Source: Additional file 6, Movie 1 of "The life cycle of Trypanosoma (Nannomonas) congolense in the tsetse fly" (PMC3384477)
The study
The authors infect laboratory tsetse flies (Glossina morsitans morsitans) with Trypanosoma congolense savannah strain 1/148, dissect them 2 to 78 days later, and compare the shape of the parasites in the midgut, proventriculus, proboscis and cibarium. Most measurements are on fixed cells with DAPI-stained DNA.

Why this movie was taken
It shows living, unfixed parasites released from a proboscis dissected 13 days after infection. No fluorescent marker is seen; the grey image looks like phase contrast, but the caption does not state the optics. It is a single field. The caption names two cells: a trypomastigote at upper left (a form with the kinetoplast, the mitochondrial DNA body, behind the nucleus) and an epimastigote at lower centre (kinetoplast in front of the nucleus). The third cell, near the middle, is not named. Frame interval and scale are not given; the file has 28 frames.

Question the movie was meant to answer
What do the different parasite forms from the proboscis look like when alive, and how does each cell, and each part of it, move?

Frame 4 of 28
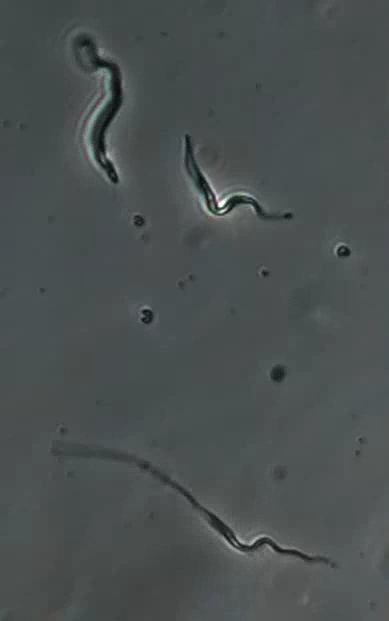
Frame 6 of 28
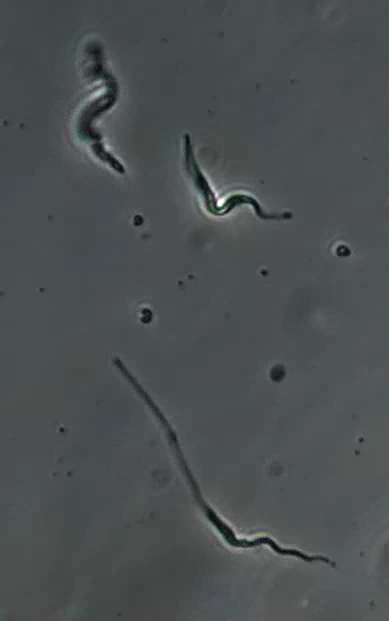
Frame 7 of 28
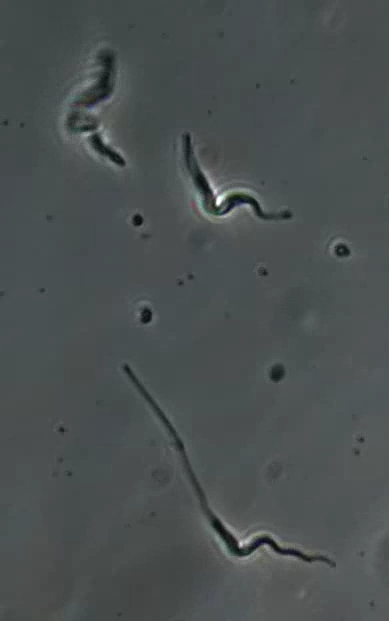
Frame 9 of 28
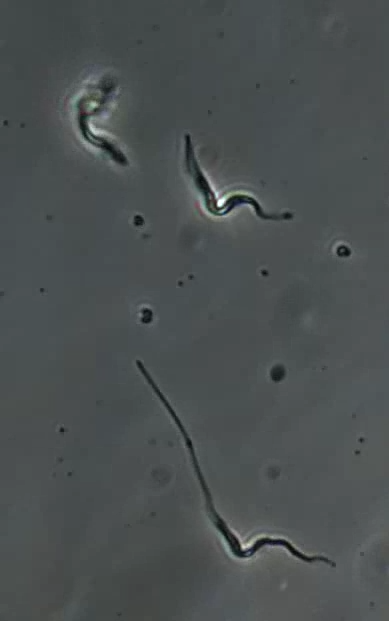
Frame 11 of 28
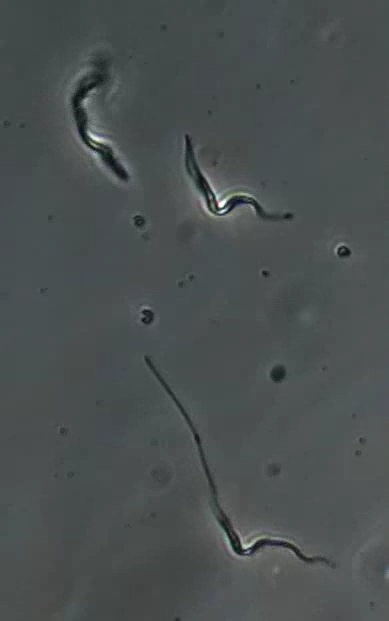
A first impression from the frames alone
The long extension swings about 75° while neither the wavy end nor the pivot moves away, so the torque seems to be grounded on the glass. Frames: the extension turns from nearly in line with the wavy end to roughly perpendicular to it. The anterior tip returns to almost the same place, and the bend at the extension's base shifts only slightly. Established knowledge: a free swimming cell has no net torque, so turning the longer part one way should turn the shorter part markedly the other way. Inference: the anterior is held at more than the tip, perhaps along a stretch of flagellum up to the bend. This goes beyond the earlier reading of a lightly stuck tip. It would suit a proboscis epimastigote ready for flagellar attachment, but nonspecific sticking to glass would look the same.

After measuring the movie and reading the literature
Long parasite swings from a held front end
In one movie, a single long trypanosome from a tsetse fly's mouthparts swings its stiff rear through about 76 degrees while the outer part of its front stays put, so the front seems to be stuck along a stretch or at two or more points, as related stages are known to do on glass.

Trypanosoma congolense must stick to the tsetse mouthparts by its flagellum before making infective forms. This movie, taken to show what live proboscis forms look like, contains one long epimastigote whose stiff rear swings while the outer part of its front stays still. Everything below rests on that one cell and one swing. No test of contact with the glass exists.

The swing is real. The extension turns 76 degrees between frames 3 and 28, half of it in the first two frame steps. Debris and a still neighbouring cell show that stage and focus add only a pixel or two. The outer front stays within 1-2 pixels in focused frames and is nearly as still as that neighbour; the same measure readily picks out the beating trypomastigote.

The first reader overstated two things. A middle segment of the wavy front snaps straighter around frames 7-10, and the bend shifts by 10-18 pixels.

Does this need more than a stuck tip? I fed the measured shapes to a flat drag model. A free cell should have turned its front 59 degrees; a tip-pinned cell 44; a cell with a hundredfold front drag 24. The front actually turned about 2 degrees the other way. Holding the outer 20 pixels still leaves 21 degrees, 30 pixels leaves 6, and 40 pixels none. Two pins 60-80 pixels apart also come close. One pixel of tracing error does not change this order. The good fits are partly built in, since the shapes came from a cell whose front was still; what counts is that the free and single-pin models fail. They assume no outside push, which I could not test.

So a front held along a stretch, or at two points, is likely for this cell, about 80%. A continuous bond up to the bend is not supported, because the middle segment moves. The cause is open: one of the two other cells and two tracked particles are also immobile, so ordinary sticking is as likely as flagellar attachment. Neither other movie has a comparable cell.

The source paper uses the movie only for the rigid rear, though it cites attachment by hemidesmosomes. Its opened figures show fixed cells or drawings. The nearest work is PMC5957336: proventricular cells of this species attach to glass by the front tip and later by the mid-flagellum. A review describes lateral plaques. What is left as new is a single example in a long proboscis epimastigote.

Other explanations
1. Nonspecific sticking or squeezing under a coverslip, as the cause of the hold. For: the middle cell (1 of the 2 other cells) and two tracked debris particles are also immobile; proboscides were teased in plain PBS. Against: nothing decisive. About 50:50 with specific flagellar attachment; no available test separates them.

2. Single stuck point. Against: predicts +44 deg (tip), +56 (40 px) or +67 (80 px) front rotation, seen -2. About 7%.

3. Free cell with extra wall drag on the front. Against: 100x drag still gives +24 deg. About 3%.

4. External flow or contact pushing the extension. Not tested: the tracked debris is stuck and cannot report flow. It would leave the outer front needing a hold, but the torque-free calculation would no longer apply strictly, so the length of hold would be less certain. About 10%.

5. Focus or stage artefact. Against: 76 deg turn across focused frames with fixed debris. Under 1%.

6. Out-of-plane turning. Traced length is 310-330 px, so mainly in plane; a small contribution is possible.

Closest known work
Nearest: PMC5957336 (opened in passages), same species and including strain 1/148. Proventricular trypomastigotes attach to a glass coverslip by the anterior end within 30 minutes, first by the flagellar tip; the attachment zone later moves to the mid-flagellum and the front tip moves again; the bond resists detergent. Same: front-end hold on glass by tip, then mid-flagellum. Different: trypomastigotes, remodelling over hours, no long rigid extension or torque argument.

PMC10734937 (review, opened): T. congolense attaches first by the tip, then along the flagellum through lateral plaques. Same kind of hold; no swinging cell in passages read.

PMC10337175 (opened): T. simiae proventricular cells probe with the flagellar tip for 30-60 min and then attach to glass; T. congolense attaches almost as soon as it touches. Same tip-first attachment; other species, no extension swing in passages read.

PMC10919850 (opened): flagellum-based plaque and regulation of attachment in T. congolense. PMC11520290 (opened): Crithidia adhesion; it cites lateral adhesion in Leishmania mexicana.

PMC10195081, PMC11322530, PMC5039179, PMC3246432: found, not opened.

Left as new: only the single example of a long proboscis epimastigote swinging its rear from a held front.

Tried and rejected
Free, raised-drag (5x, 20x, 100x) and single-pin models fail. A 20 px clamp, which my first run might have rejected only because of tracing error, was retested with the outer front averaged and with 1 px noise; it still falls short. Stage drift and focus excluded. Automated traces ran past the tip into a blurred blob in frames 26-28 and were cut at x=338. Patch registration of the bend and mid-front failed after they changed shape (correlation mostly 0.2-0.5 at the bend), so ridge heights were used. Trypomastigote end tracking was unreliable; no claim rests on it. Six searches found no swinging or tethered proboscis epimastigote in titles and openings.

